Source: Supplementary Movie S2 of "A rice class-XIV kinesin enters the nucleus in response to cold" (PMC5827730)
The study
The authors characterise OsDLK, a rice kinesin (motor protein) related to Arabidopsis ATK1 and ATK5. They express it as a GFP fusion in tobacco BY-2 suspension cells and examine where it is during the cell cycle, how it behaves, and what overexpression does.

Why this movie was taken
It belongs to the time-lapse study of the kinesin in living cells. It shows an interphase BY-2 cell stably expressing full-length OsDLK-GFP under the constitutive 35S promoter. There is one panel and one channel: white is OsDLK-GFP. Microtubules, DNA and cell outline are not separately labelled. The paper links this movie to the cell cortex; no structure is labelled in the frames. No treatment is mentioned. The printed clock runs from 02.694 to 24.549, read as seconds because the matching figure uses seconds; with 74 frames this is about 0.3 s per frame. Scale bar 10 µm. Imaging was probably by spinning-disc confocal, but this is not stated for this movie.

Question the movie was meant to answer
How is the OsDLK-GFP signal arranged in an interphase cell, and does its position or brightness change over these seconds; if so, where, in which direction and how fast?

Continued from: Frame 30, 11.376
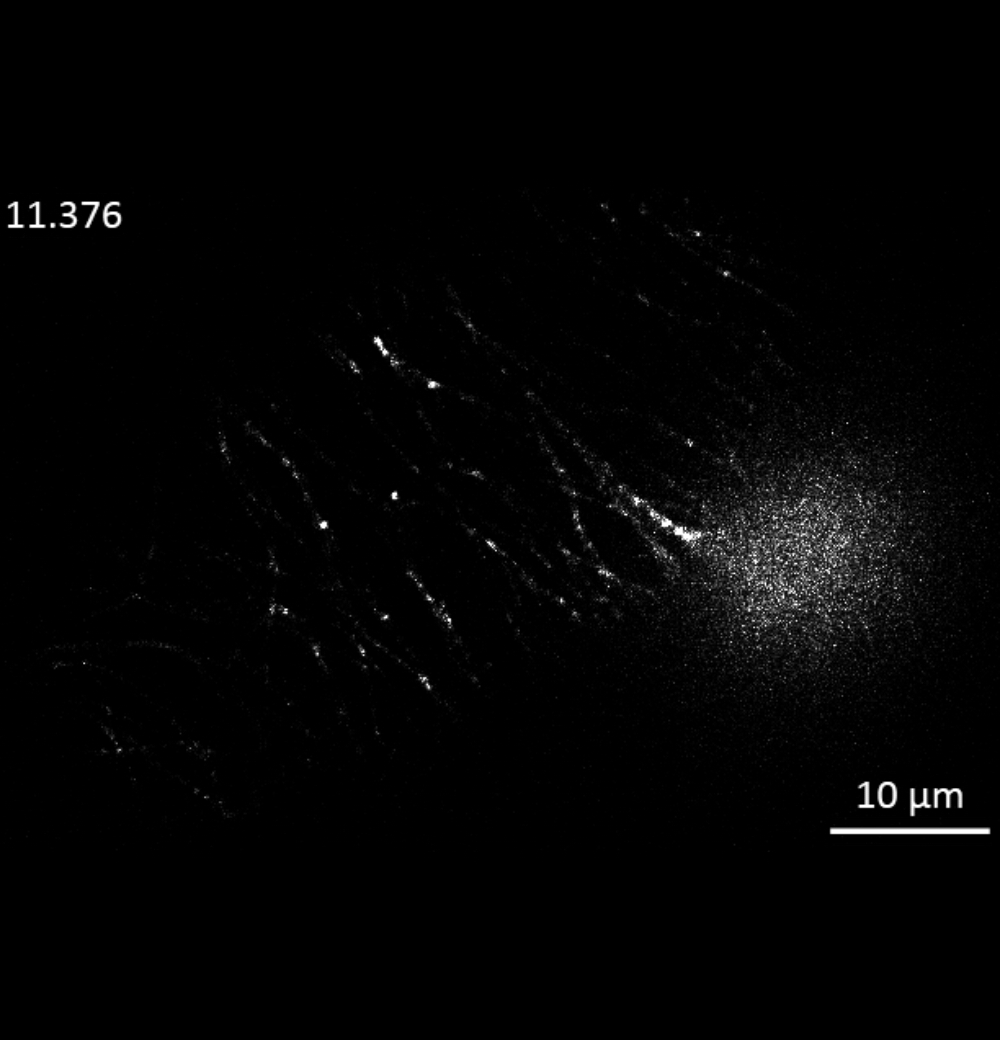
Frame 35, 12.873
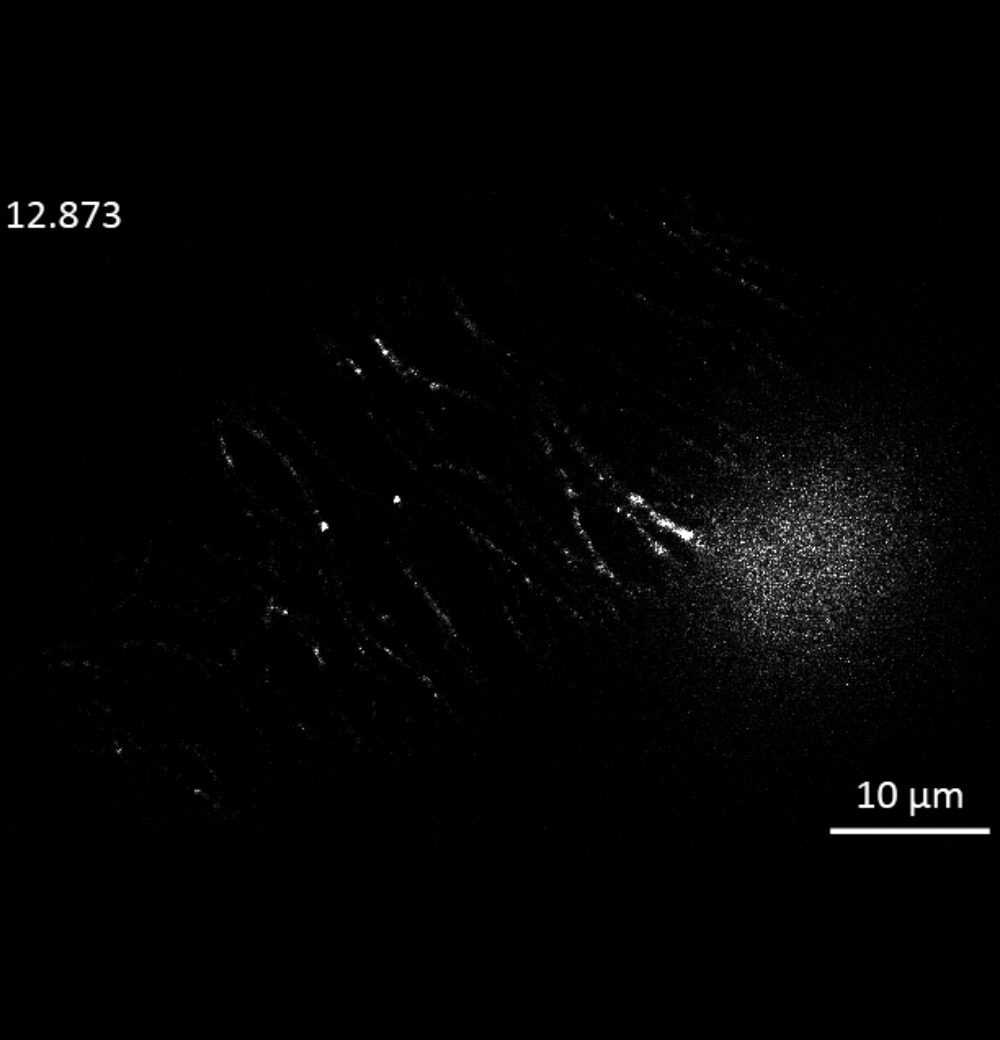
OsDLK-GFP is being redistributed locally rather than carried far along its filaments. The motor-poor arm of the fork, which had been dimming, regains signal within about 0.6 s and keeps it as a distinct second streak. The filament beside the fork becomes more evenly decorated as its end cluster loosens. The array itself holds its place, so the earlier loss on that arm looks like fluctuating motor occupancy, not disassembly of the underlying bundle. Rebinding or arrival of motors along the track would both restore it.

Elsewhere signal falls across the whole array, by roughly a fifth within 1.5 s, and several beads dim where they sit. Because distant filaments fade together and the pool dims slightly too, bleaching is a likely part of this and motor release cannot be separated from it; the fork arm's gain is a local exception.

The isolated mid-array cluster and its neighbour stay bright. The isolated one advances about 0.3 µm in 1.5 s, near 0.2 µm/s, and its neighbour no more than about 0.1 µm, near the measurement limit. The isolated cluster has therefore slowed again, consistent with movement at an uneven pace. The dim cluster is lost in the background. The diffuse pool persists.

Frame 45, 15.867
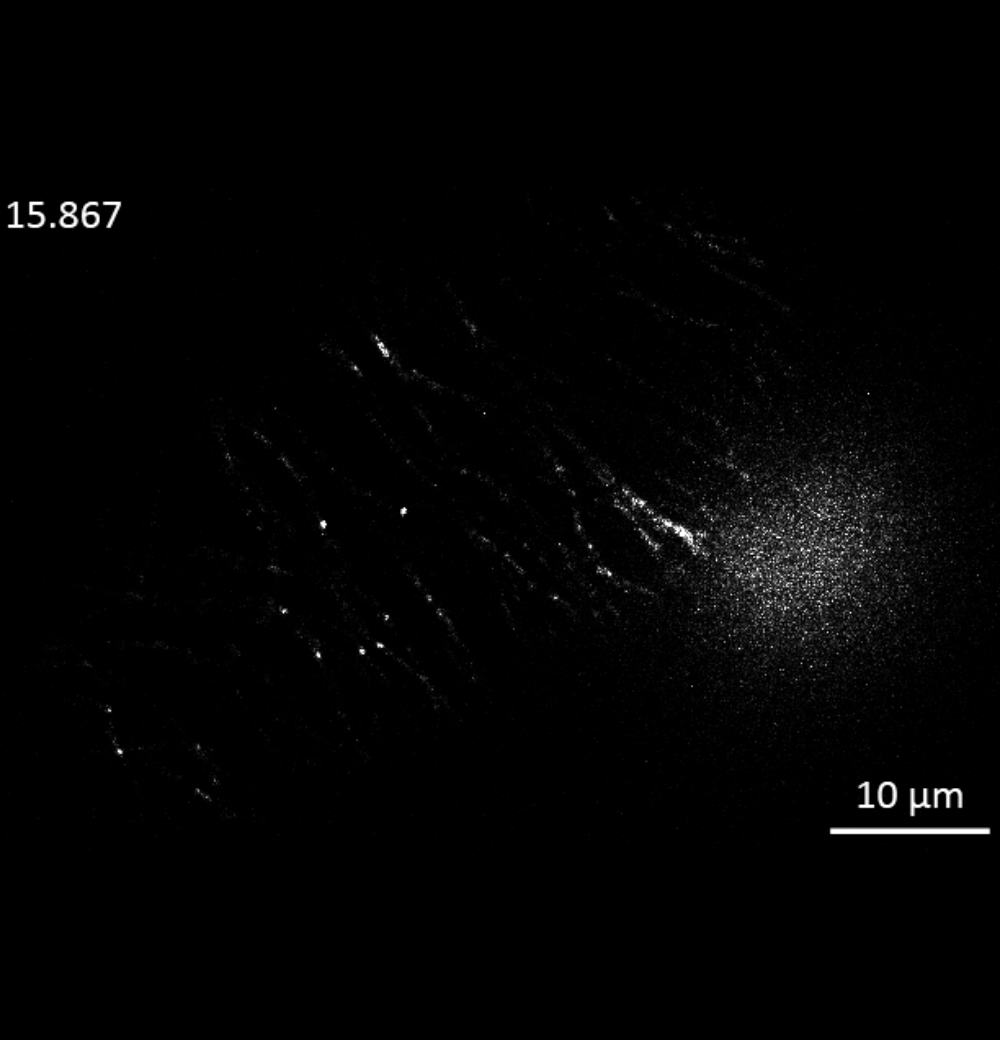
One OsDLK-GFP cluster keeps travelling while others collect in place, so the motor behaves differently at different sites of the same array. The isolated mid-array cluster advances about 0.9 µm in its established direction, close to 0.3 µm/s, and stays compact. Its progress is spread across the 3 s and its earlier slowing did not become a lasting stall. It still has faint labelled filament ahead and none behind, which favours a motor group at a shrinking microtubule end. Its neighbour remains bright but essentially stationary, probably held on its track.

On the motor-poor fork arm, the labelled patch draws back about 0.4 µm toward the junction of the arms, away from the diffuse pool and opposite in sense to the travelling cluster. Motor movement along the arm, loss at its outer end or a shortening microtubule could each do this.

Farther from the diffuse pool, a small compact cluster brightens on a crossing filament and keeps its position for about 2 s, too long for single-frame flicker. Motors probably accumulate there by local binding or arrival along the filament.

The favoured site at the filament end beside the fork brightens once more, then weakens, supporting fluctuating occupancy. Both fork arms persist, and the pool shows no clear depletion.

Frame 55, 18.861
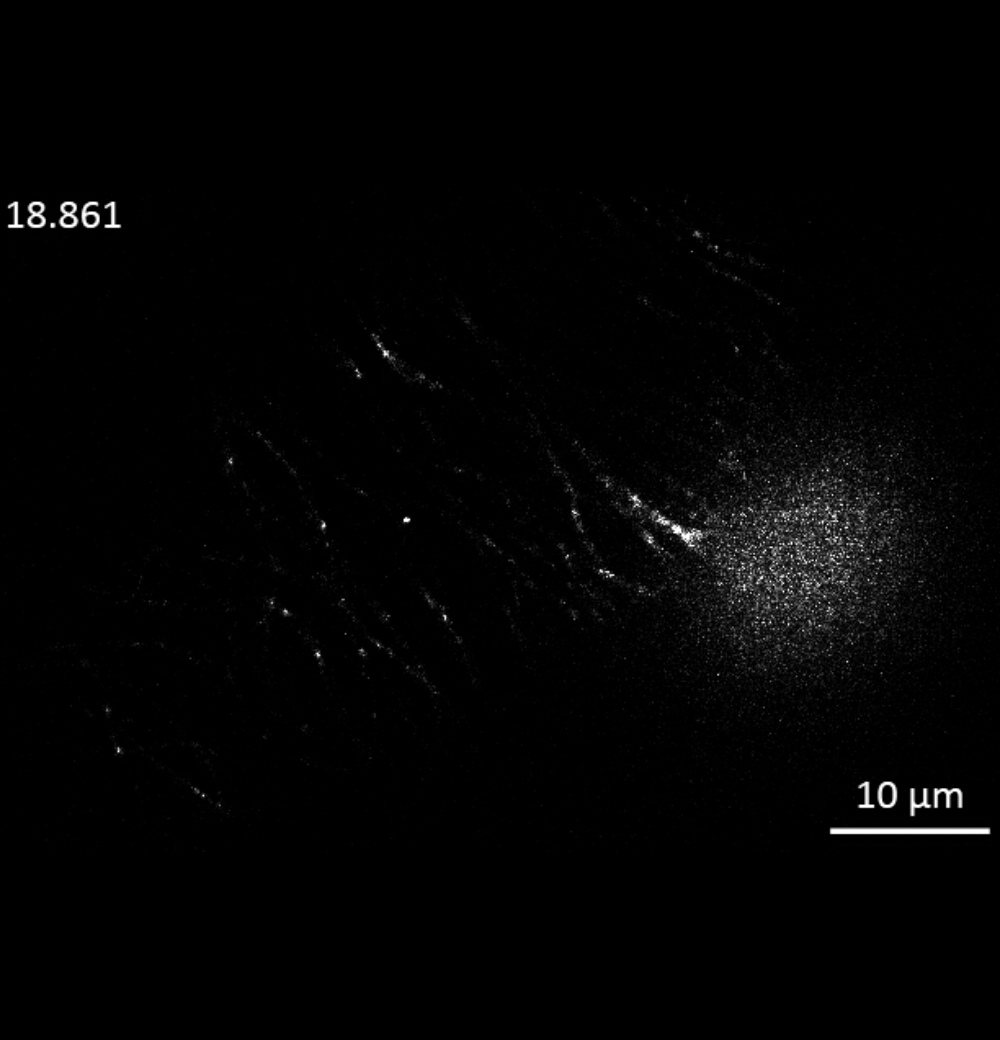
Several OsDLK-GFP clusters are loosening or dimming on their tracks, while the one steady traveller continues slowly. The isolated mid-array cluster advances about 0.6 µm in 3 s, near 0.2 µm/s. It stays compact and keeps its direction, with no clear burst. Its stalled neighbour loses about 40% of its brightness in uneven steps without moving. The array as a whole loses less than 20%, so motors have probably left that cluster, which was not a permanent trap.

Farther from the fork, another bright cluster gives way to an elongated streak. About 4 µm along the same filament, a site that had faded lights up again for roughly 2 s and then dims. Local binding and release would explain this as well as transport.

The site at the end of the filament beside the fork weakens, then re-forms, again suggesting reversible occupancy. On the motor-poor fork arm, the patch and its outer edge draw back a further 0.4 µm toward the junction, about 0.13 µm/s, while the other arm stays heavily loaded. Shortening of a microtubule within that bundle would fit this steady retreat, as would motors moving or being lost along it; a microtubule label would be needed to tell. The diffuse pool keeps its extent.

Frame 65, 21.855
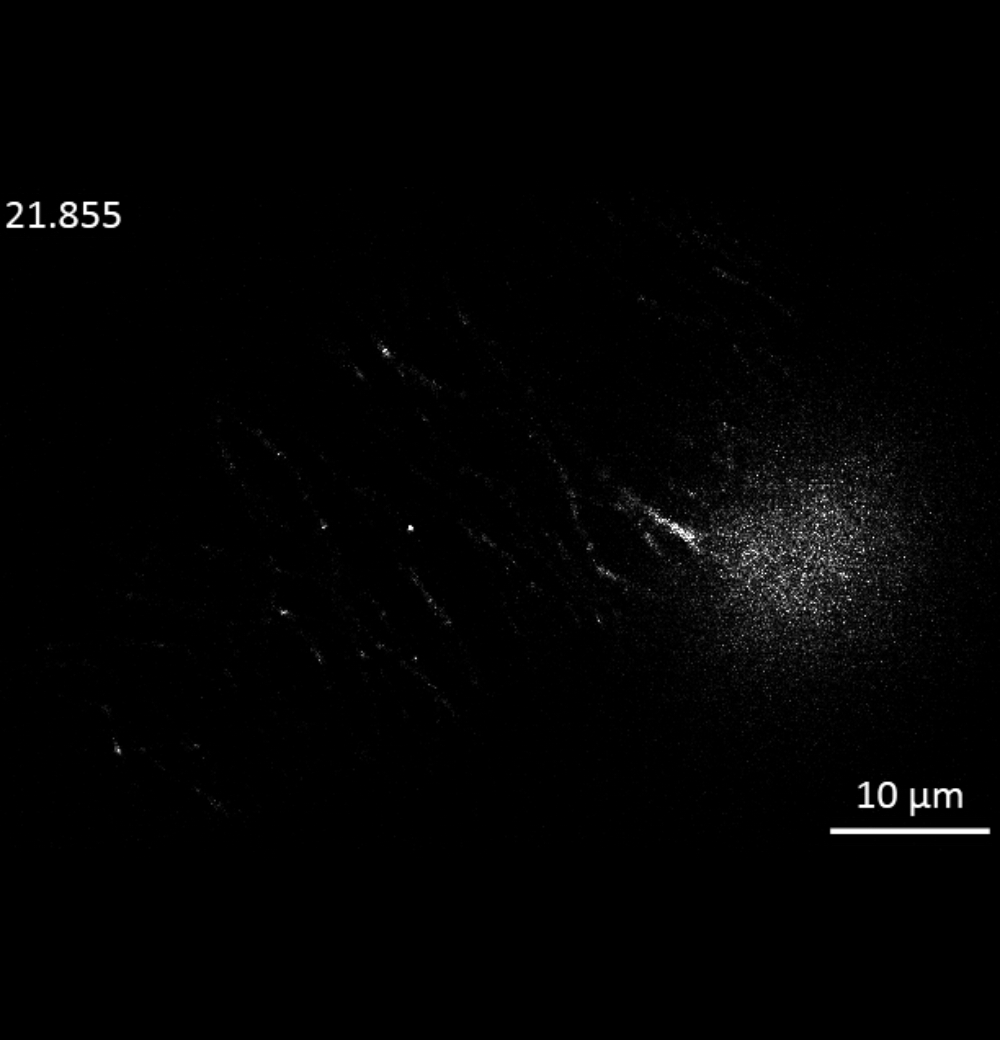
OsDLK-GFP keeps travelling in one compact cluster while the rest of the array grows fainter. The isolated mid-array cluster advances about 0.6 µm over 3 s, close to 0.2 µm/s, in small, fairly even steps and its usual direction. It has kept this slower pace for about 6 s without dispersing, so its motors probably stay together as a group. With label ahead of it and none behind, that group is more likely held at a shortening microtubule end than walking along a persistent filament. Its neighbour flickers in place and ends dim, so the two remain independent.

On the loaded arm of the fork, a separate bead merges into a blurred patch and the heavy streak becomes smoother, probably as motors spread along a stable bundle. The site at the filament end brightens briefly about halfway through and then weakens, again showing reversible occupancy.

Signal falls by about a third across the array, in near and distant filaments alike, and the pool falls slightly too. Such widespread fading points to bleaching, with a focus shift possible, and gives no good evidence of motor release. The pool shows no matching gain.

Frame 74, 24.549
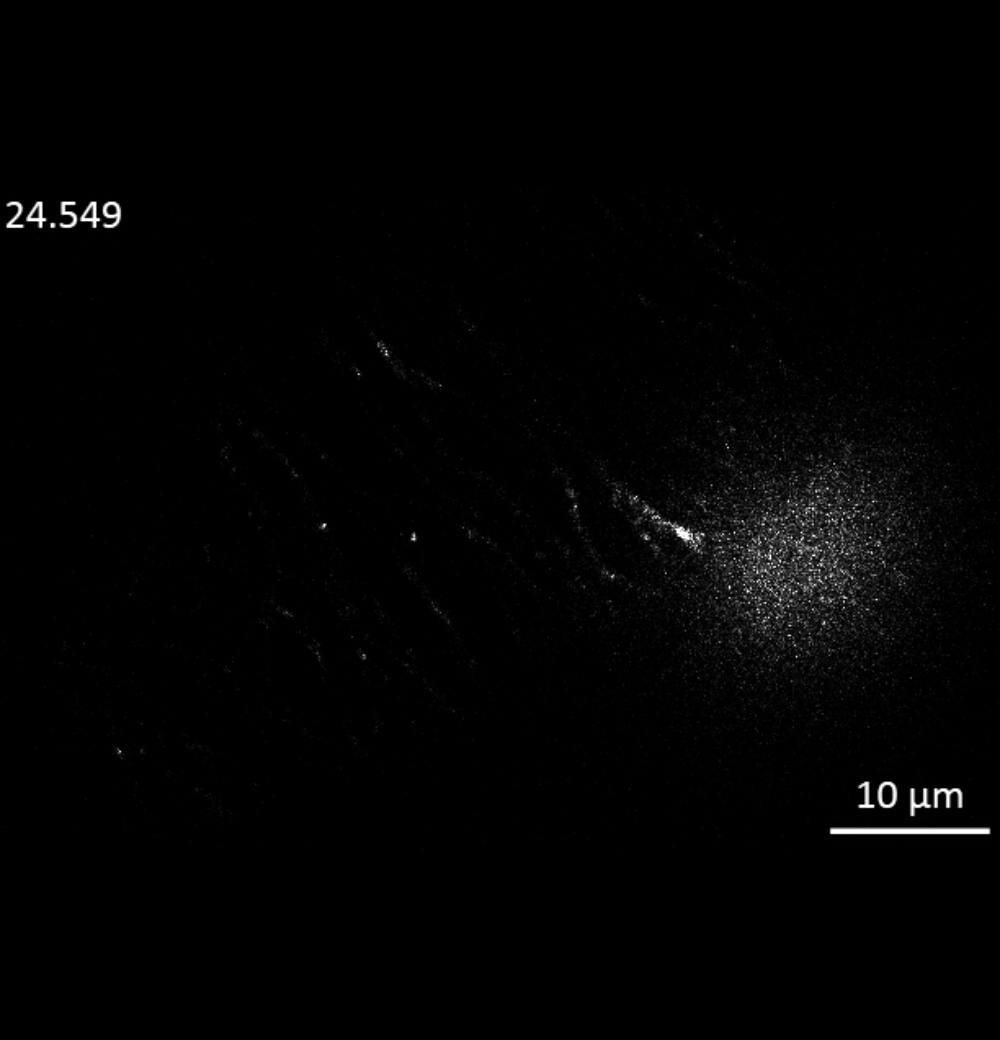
OsDLK-GFP still moves in one compact cluster while motors gather at a focus on the fork. The isolated mid-array cluster barely shifts for about 0.9 s, then advances in its usual direction, covering about 0.6 µm in 2.7 s (mean near 0.2 µm/s). Its neighbour stays put, again excluding cell drift. Adding the earlier steps, the cluster has covered nearly 6 µm in 22 s.

Throughout this run, filament ahead of the cluster is labelled and filament behind is dark, and the cluster now lies about 2 µm from a labelled streak nearly in line with it. A motor group riding a shrinking microtubule end fits this best. Its mean speed is close to plus-end shrinkage in Arabidopsis, about 0.3 µm/s (PMC5443160). Walking motors that leave a bare track behind are not excluded without a microtubule label.

On the loaded fork arm, the smooth streak condenses within about 2 s into a compact cluster near its end beside the diffuse pool, probably by arrival along the bundle or local binding. The filament beside the fork becomes more evenly decorated, while the array keeps fading, probably largely through bleaching. The pool changes little.

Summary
Class-XIV kinesins generally walk toward microtubule minus ends and crosslink neighbouring microtubules. Here OsDLK-GFP is distributed unevenly on thin filaments, probably cortical microtubules. Most motor signal changes without lasting travel, suggesting that binding, release and short-range movement remodel the motor load on nearly fixed tracks. Three mid-array clusters are the clear travellers, all in the same general direction. The isolated one moves from 02.694 to 24.549 at an uneven pace, covering nearly 6 µm. Its neighbour moves 1.7–2 µm, stalls at about 9 s, dims after 15.867 and stays put. A dim third cluster beside the brightest mid-array streak covers about 4 µm at 0.4 µm/s and is lost by about 12.5 s. The isolated and dim clusters have labelled filament ahead and none behind, as expected at shrinking microtubule ends. On the filament beside the fork, an end-site cluster builds by 08.981, then repeatedly weakens and re-forms. One fork arm loses and regains signal (11–13 s), then its patch draws back about 0.8 µm toward the junction (12.6–20 s); the other condenses into a compact end cluster by 24.549. The whole array fades to about a fifth of its starting signal, probably largely through bleaching. A diffuse pool, possibly the nucleus, persists with about three quarters of its signal.

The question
The movie answers this partly. OsDLK-GFP is arranged as beaded tracks, brighter clusters, a heavily loaded fork and a diffuse pool (02.694). Position clearly changes for three clusters, which move along the general filament direction, toward the side of the array where the fork's loaded end lies. The isolated one averages about 0.26 µm/s, from about 0.37 µm/s early (02.694–07.185) to 0.2 µm/s late (15.867–24.549); its neighbour also averages about 0.37 µm/s early, then stops. Most other sites change brightness in place, as at the end site in 07.185 and 08.981. Brief rises and falls shared by pool and filaments, as at 07.185, reflect imaging, not motor exchange. The isolated and dim clusters most likely ride shrinking ends; the neighbour, with label on both sides, may walk. Without labelled microtubules, polarity and mechanism remain unproven.

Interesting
First, the isolated cluster stays compact for 22 s at the rear limit of a labelled filament, and still has roughly 80% of its signal when the array has lost about 80%. A shrinking plus end could sweep up motors from the disappearing lattice. Its speed and that of the dim cluster lie near Arabidopsis plus-end shrinkage, about 0.3 µm/s (PMC5443160), and above the 0.115 µm/s of purified rice kinesin OsKCH2, another class member (PMC5852081). A microtubule label and an ATPase-dead mutant would separate end-riding from walking.

Second, accumulation sites on the fork and the neighbouring filament lie near filament ends on the side toward which clusters travel. If polarity is shared, motors may pile up at minus ends. This is tentative, from few sites, and one fork arm's patch retreats the opposite way; EB1 comets would give polarity, and photobleaching the ends would show exchange.

Third, filaments fade more than the fork, and the fork more than the pool. Motors may bind bundles more stably than single filaments, but bleaching of a thin cortical layer beside a deep reservoir, and display clipping, could produce the same order. Confidence is low. Bleaching controls, z-stacks and recovery measurements on single and bundled microtubules would test this. A DNA marker would identify the pool; in other work OsDLK-GFP was seen both on cortical microtubules and in nuclei (PMC9181729).

